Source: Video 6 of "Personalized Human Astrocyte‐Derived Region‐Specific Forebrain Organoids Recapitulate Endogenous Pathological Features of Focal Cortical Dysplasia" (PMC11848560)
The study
The authors reprogram astrocytes from patients with focal cortical dysplasia type II, a cause of epilepsy, into stem cells, grow dorsal and ventral forebrain organoids from them, and compare these with controls. Separately, they make cardioids (heart-type organoids) from the human embryonic stem cell line H9, to ask whether heart-type cells joined to forebrain organoids affect neural network activity.

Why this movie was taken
It is most likely part of the basic check of the cardioids alone. H9 spheres were embedded in Matrigel, treated with the WNT activator CHIR99021 and later the WNT inhibitor IWP2, then cultured on a shaker. The view is a single panel that looks like transmitted light, with no fluorescent marker. No clock or scale bar is visible in the frames supplied; age, frame interval and playback speed are not given. The text cites Videos 6 and 7 together for cardioids, so the exact content of this one is inferred.

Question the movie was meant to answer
Does the tissue show any movement or change of shape over time, and if so, where and with what timing?

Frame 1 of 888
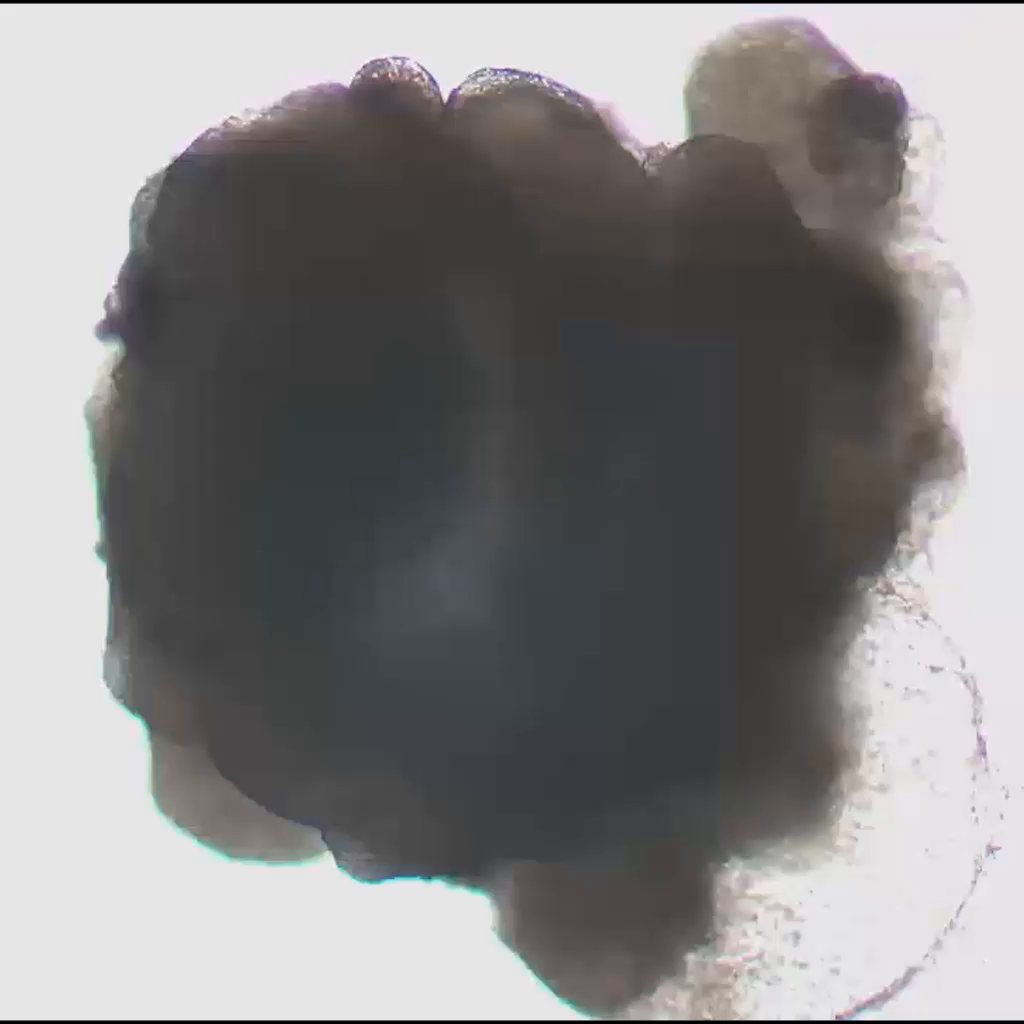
The tissue is most likely a cardioid, a heart-type organoid grown from H9 embryonic stem cells. In this kind of protocol, CHIR99021 activates WNT signalling and pushes the cells toward mesoderm, and IWP2 then blocks WNT so that part of that mesoderm becomes cardiomyocytes, usually alongside stromal, endothelial or epithelial cells. In working cardiac tissue, spontaneously depolarising cells start action potentials that spread through gap junctions. Calcium entry triggers further release from the sarcoplasmic reticulum, sarcomeres shorten, and the tissue relaxes as calcium is pumped back. With no calcium or voltage reporter here, contraction can be read only from repeated movement of the tissue, which the movie is set up to test.

At this moment the organoid is a thick, multicellular mass whose core passes little light, so beating inside it would show mainly at its margin. Rounded, thinner lobes bud from the surface, suggesting uneven growth. On one flank a nearly transparent, thin-walled bulge is bounded by a fine, speckled rim; it is probably a fluid-filled cyst or a sheet of outgrowing cells, though residual Matrigel is possible. A soft wall like this could be moved passively by contracting neighbours. One frame cannot show whether the tissue beats, or which lobes contain cardiomyocytes.

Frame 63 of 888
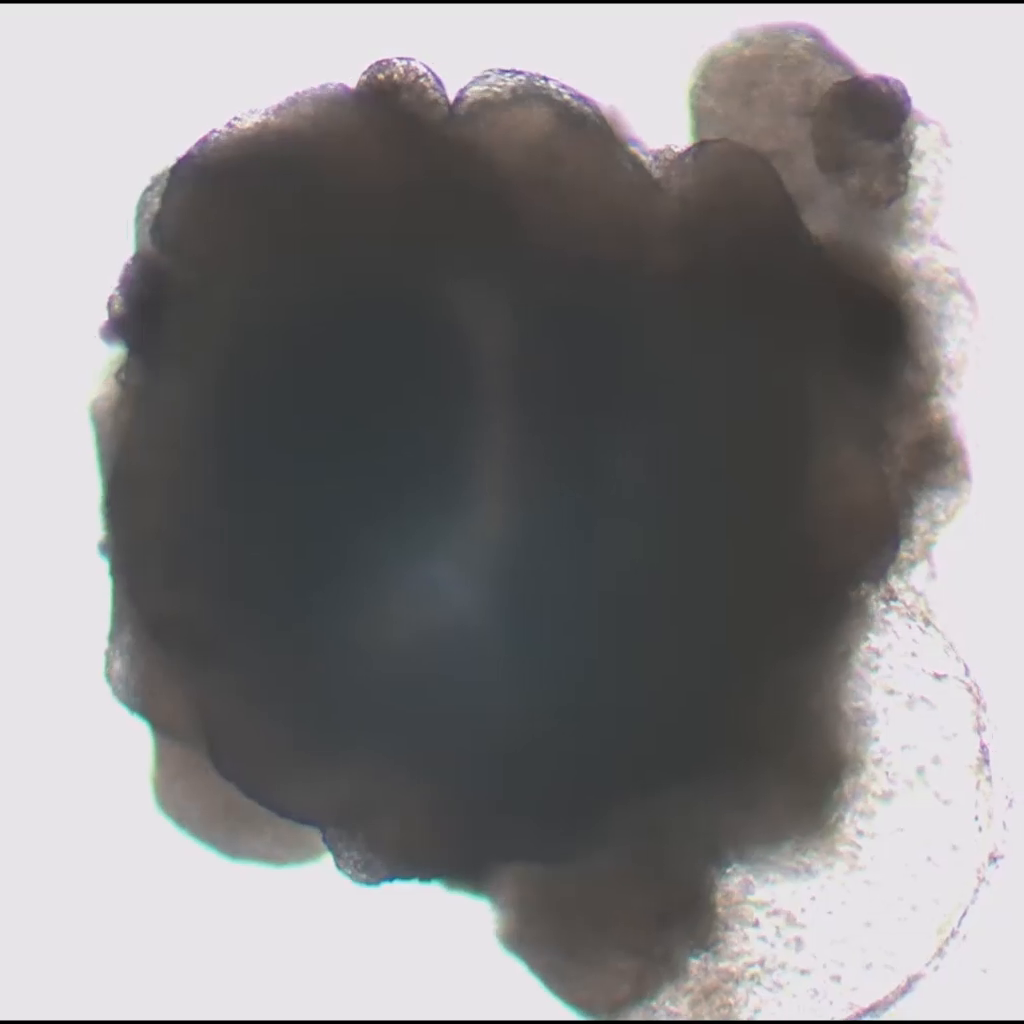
The organoid stays mechanically quiet for most of this interval, then shifts slightly at the end, which could be the start of a contraction but does not yet establish one. Its margins hold nearly the same outline until the last sampled step, when the upper lobes and both flanks move a little in the same direction. The lower lobes and the outer rim of the thin-walled bulge move less.

Such uneven displacement would fit cardiomyocytes shortening in one part of the mass and tugging on neighbouring tissue, with the opaque core hiding the source. The whole organoid tilting or rocking in the medium could look similar, so a return to the resting outline and repetition are needed to support beating.

The bulge neither collapses nor expands visibly. Its speckled texture is clearer mainly because compression has eased, and cannot be read as newly arrived cells.

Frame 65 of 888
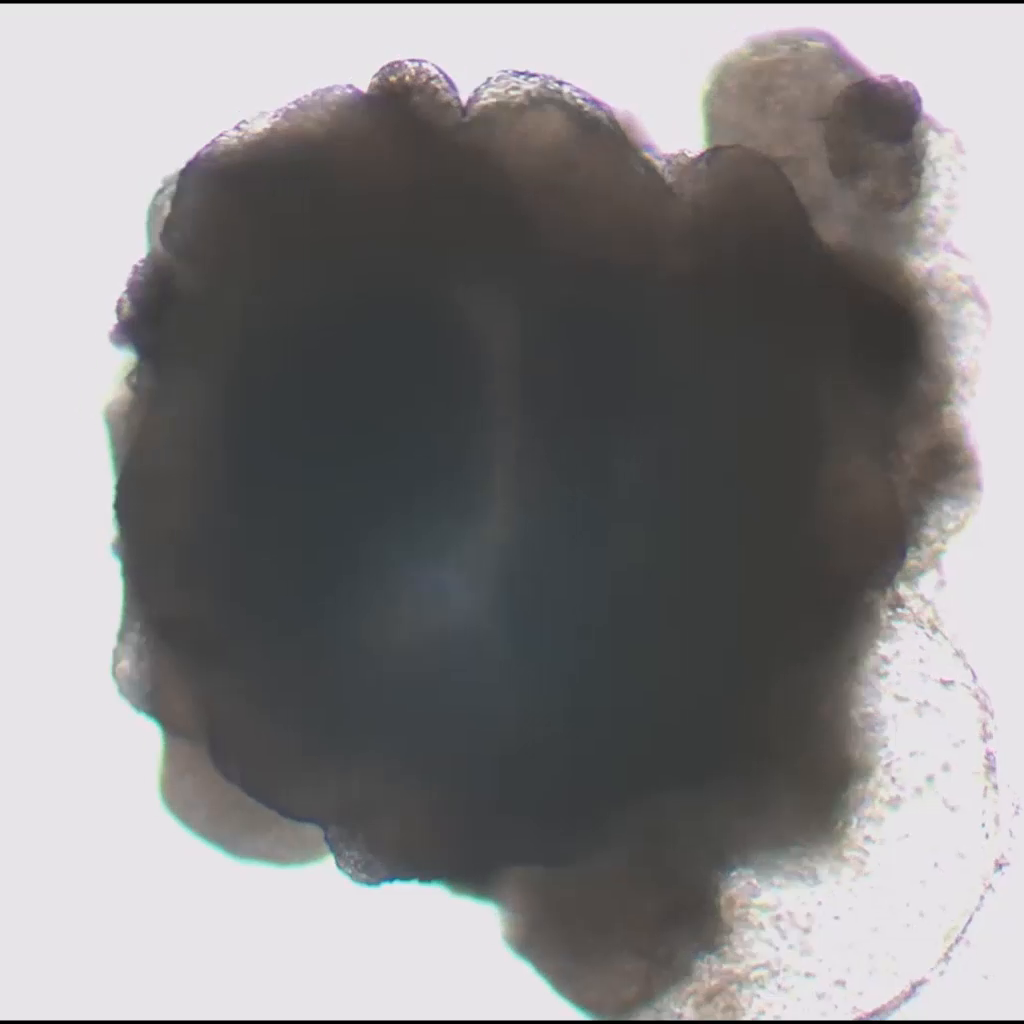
The organoid is now in mid-stroke of a quick sideways sway, clear enough to count as a real mechanical event. Its upper lobes, cyst and both flanks travel together toward the side carrying the thin-walled bulge and are still moving fast at frame 65, so the stroke is not over. The lowest lobe, the pale lower lobe and the bulge rim move about half as far, while the margin between those two lower lobes hardly moves, as if the mass is held there, perhaps by contact with the dish or residual matrix.

A fast stroke would suit cardiomyocytes shortening and swinging the tissue above a lower attachment. Unequal travel of neighbouring lobes means the lower edge is being strained, which a simple slide of the whole dish would not do. The mid-height width has barely changed yet, so most of what is visible is a body swing, which local contraction or a push from the medium could produce. The tissue has not begun to return, so relaxation and rhythm remain untested.

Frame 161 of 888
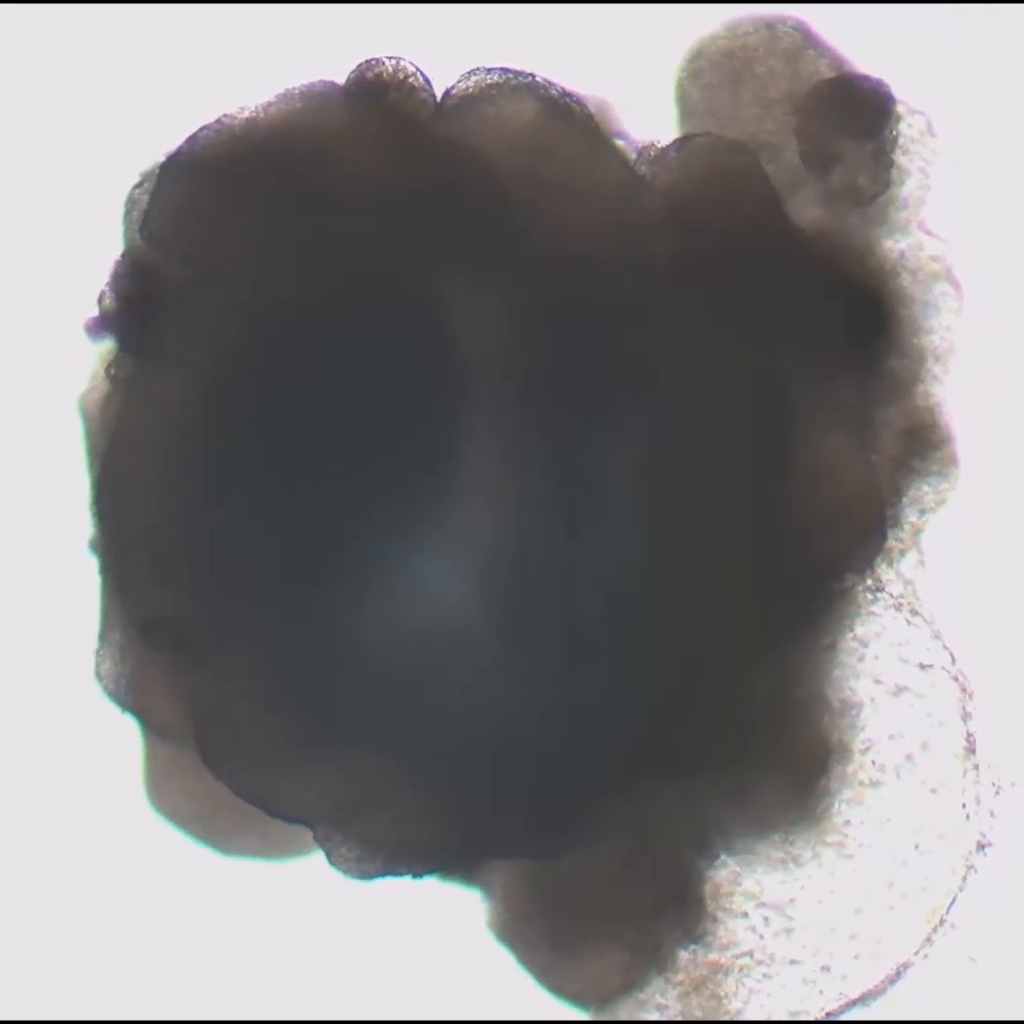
The organoid finishes its first stroke, swings back, rests, and repeats the sway, which makes rhythmic contraction more likely than a single disturbance. The first sway peaks near frame 69, with the upper mass displaced by about 3% of its width, and most of the return is done by 81. The flank opposite the thin-walled bulge then stays nearly still until a second stroke begins at about 137, peaks near 143 and is almost undone by 161. No other stroke occurs, so the two onsets are about 75 frames apart. Return and repetition along one path suit cardiomyocytes shortening together, then relaxing as calcium is cleared, with elastic tissue restoring the shape.

The organoid also changes shape. At each peak its mid-height narrows by about 1.5%, because the flank on the bulge side moves less than the opposite one, and it widens again during recovery. A rocking dish should carry both flanks equally, so this favours forces within the tissue, although out-of-plane tilt could narrow the outline too.

Recovery does not end where it started: after the first sway the mass rests about 0.5% of its width farther from the bulge side.

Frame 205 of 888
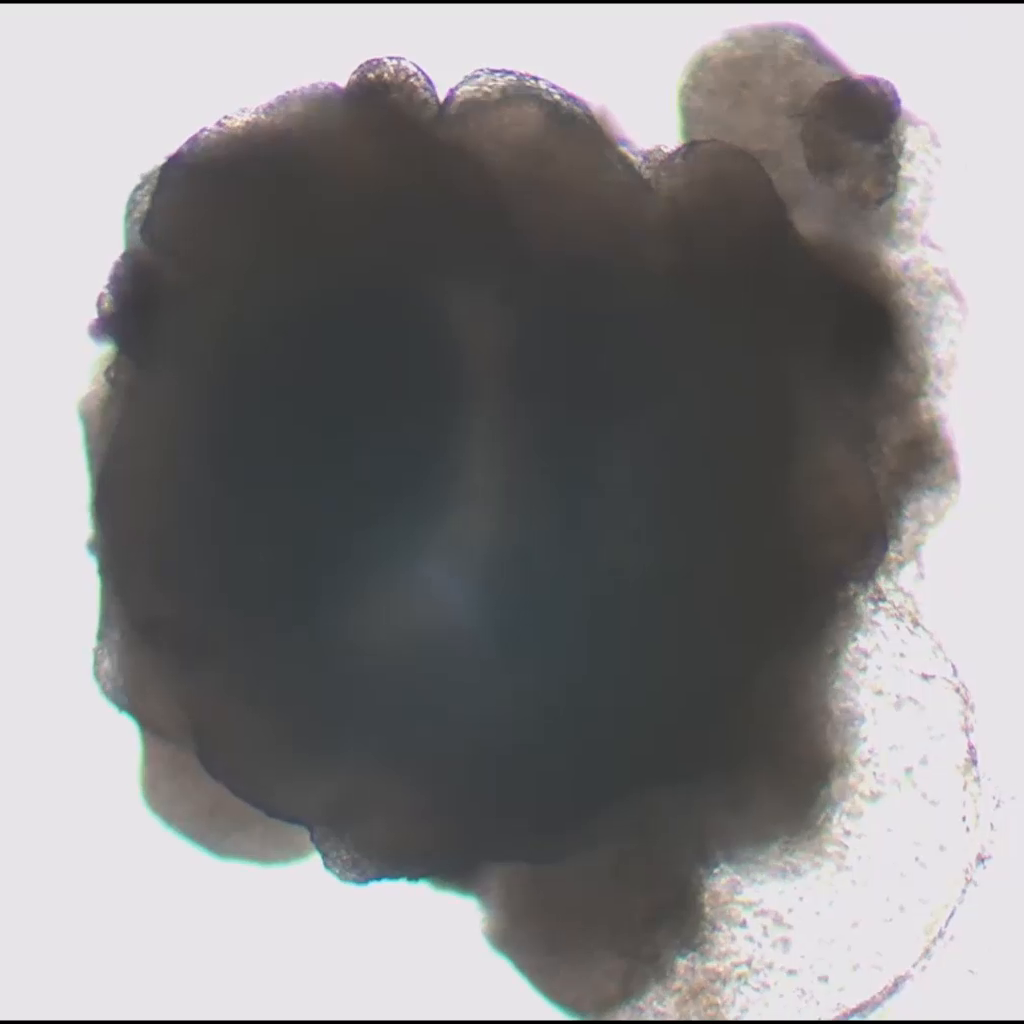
The organoid settles from its second sway and then rests until about frame 203, with no stroke in between. The flank opposite the thin-walled bulge drifts outward slightly until about 185 and then holds still, as expected of tissue between beats, with cardiomyocytes relaxed and slow elastic settling finishing the return. The new resting place is again a little farther from the bulge side than the last.

By frame 205 the upper lobes, the cyst and both flanks have begun to shift toward the bulge, and the lobes beside the cyst dip slightly. This is probably the first part of another stroke. The lower lobes, compared with 161, lie slightly farther outward because their late settling outweighs this new movement.

The quiet period fits a slow rhythm with long rests and excludes steady, rapid beating, but does not show where contractile cells lie.

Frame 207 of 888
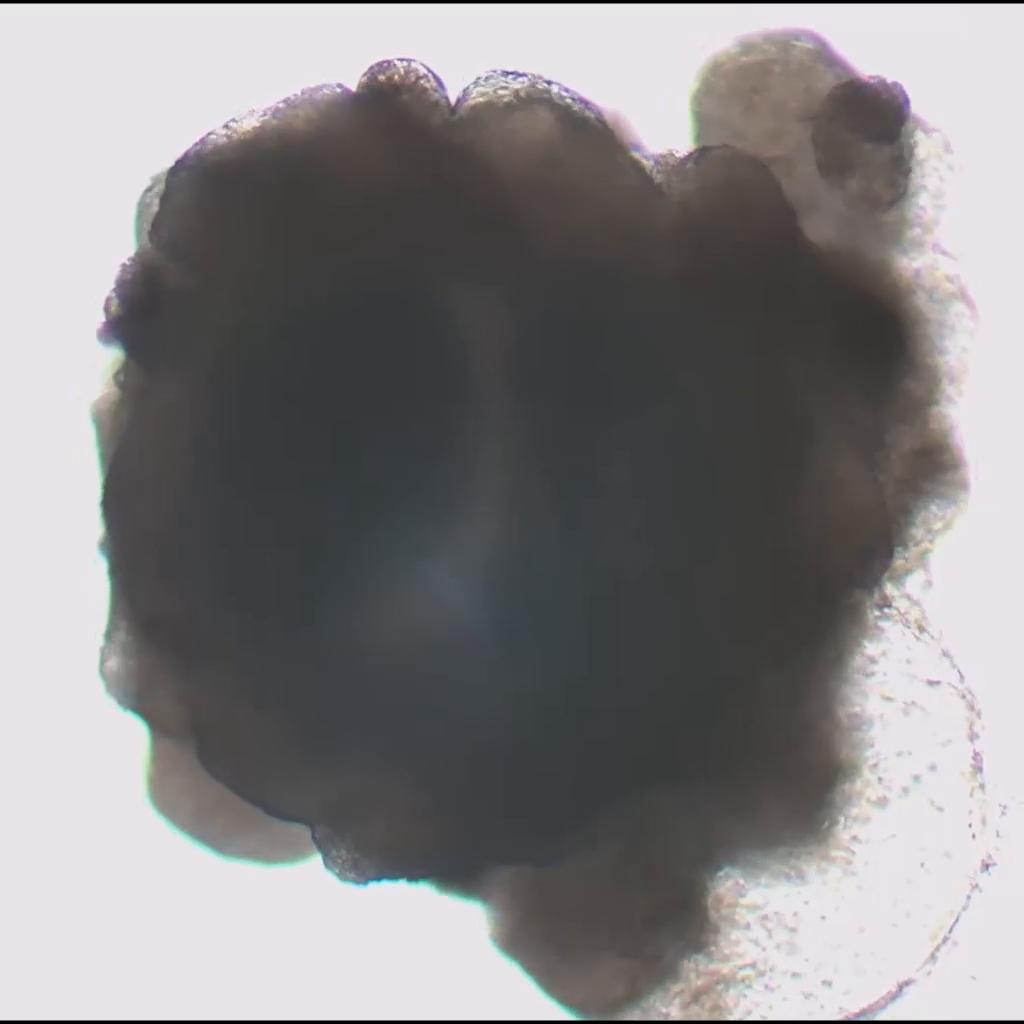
The organoid drives on with its third sway, repeating the earlier movement after a rest, which strengthens the case for rhythmic beating. Within two frames the upper lobes, the cyst and both flanks move together toward the side with the thin-walled bulge. The lowest lobe and the bulge's outer rim move about half to two-thirds as far, and the margin between the two lower lobes hardly moves, as in the first stroke. The lobes near the cyst also dip, so the tissue tilts or deforms as it moves.

The sways began near frames 62, 137 and 204, with none between, so the gaps are about 75 and 67 frames. A fairly regular interval is expected if pacemaker-like cells trigger coupled cardiomyocytes.

The organoid has not clearly narrowed this early in the stroke, so the shortening region stays hidden. Regular external pushes are not excluded, although the nearly still lower margin means the tissue does not move as one piece.

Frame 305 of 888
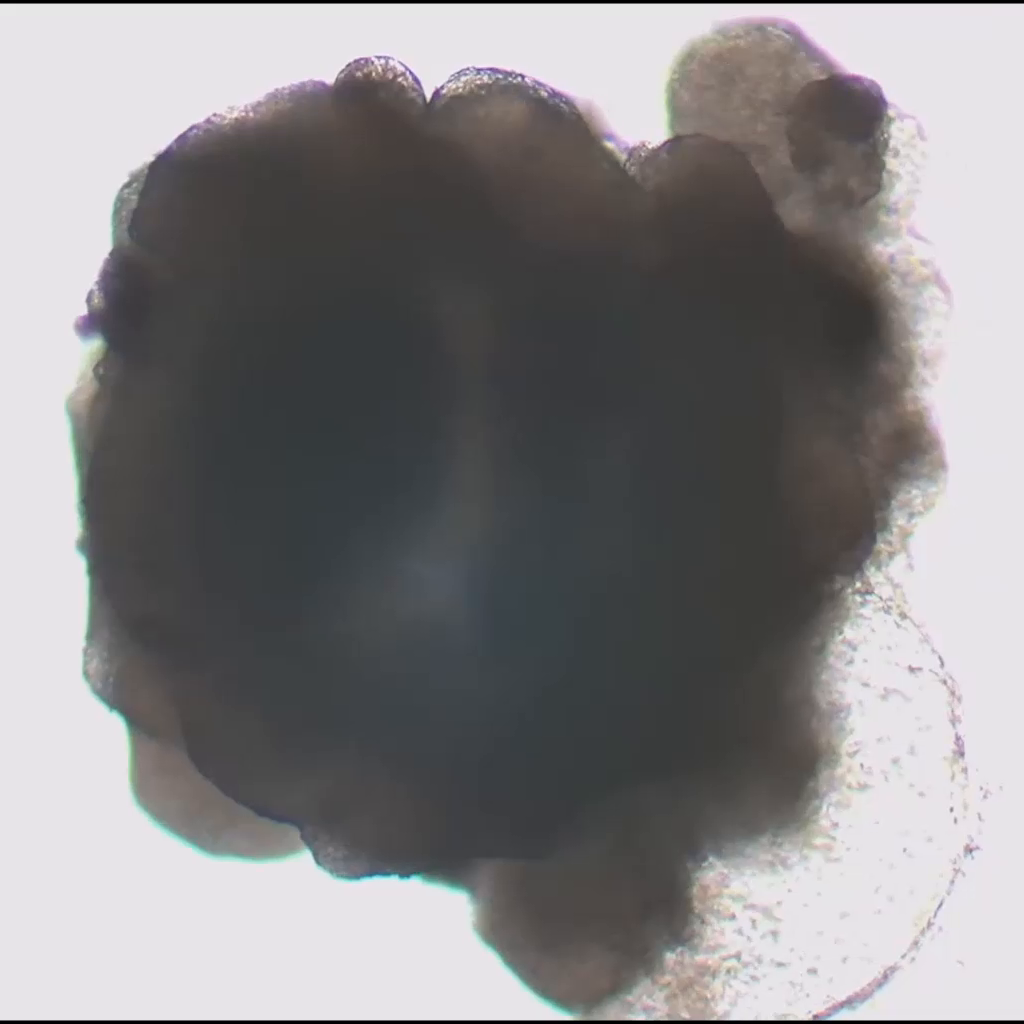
The organoid completes its third sway, rests, then makes a fourth close to when the earlier gaps would predict, so periodic beating is better supported. The third sway peaks near frame 211 and has recovered by about 240. The fourth begins near 278, peaks around 284 and has recovered by about 305, giving gaps of about 75, 67 and 74 frames between the four onsets. Each stroke takes about 7 frames to develop and more than 20 to recover. A fast stroke, slower recovery and long pause would fit synchronised cardiomyocyte shortening, then calcium clearance and elastic recoil. Smooth rocking of the dish fits less well.

The organoid narrows at mid-height by about 1.5% at each peak and widens again on return, while the margin between the two lower lobes stays nearly still. Repeated external jolts would have to distort the tissue the same way each time to imitate this. Rotation is under one degree, so most of the motion is a sideways shift.

Each recovery overshoots the previous resting place: by 305 the flank opposite the bulge lies farther out than it did before the stroke.

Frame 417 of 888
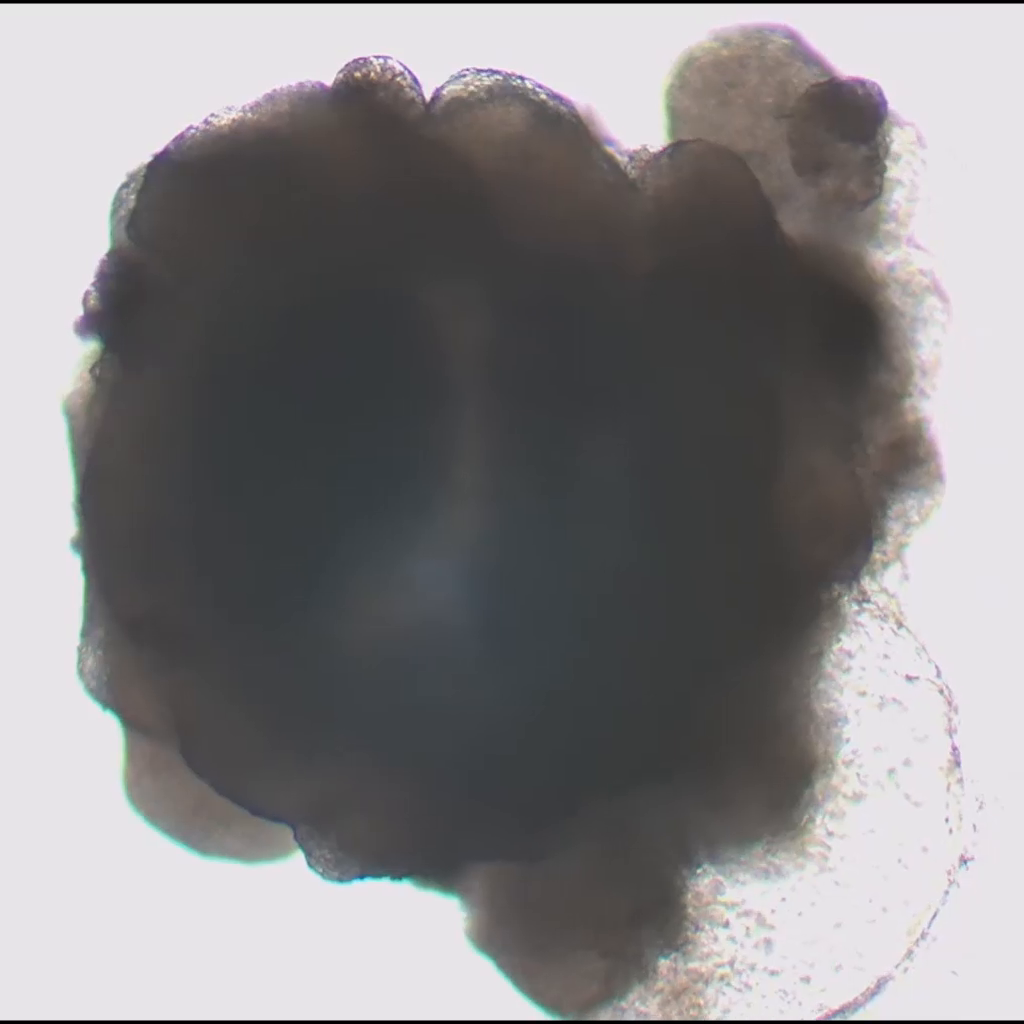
The organoid sways a fifth time, much earlier than its rhythm predicted, then pauses. This stroke starts near frame 321, only about 44 frames after the fourth began, peaks around 328 and has recovered by about 350. Its excursion is about 10% smaller than the fourth. An early, weaker beat would suit immature pacemaker-like cells firing irregularly, or a second site competing, and catching cardiomyocytes before their calcium stores had recovered. That mechanism is a guess.

No stroke occurs near frame 350 or at any time before about 416, when the upper lobes and cyst begin to move again. The long pause is therefore real. The flank opposite the thin-walled bulge creeps slightly outward during it, and the cyst's lower position at 417 belongs to the new stroke that is just starting.

The organoid narrows at mid-height during the fifth stroke as it did before, so the early event uses the same mechanics. Regular rocking of the dish would not produce an early stroke, though an irregular knock could.

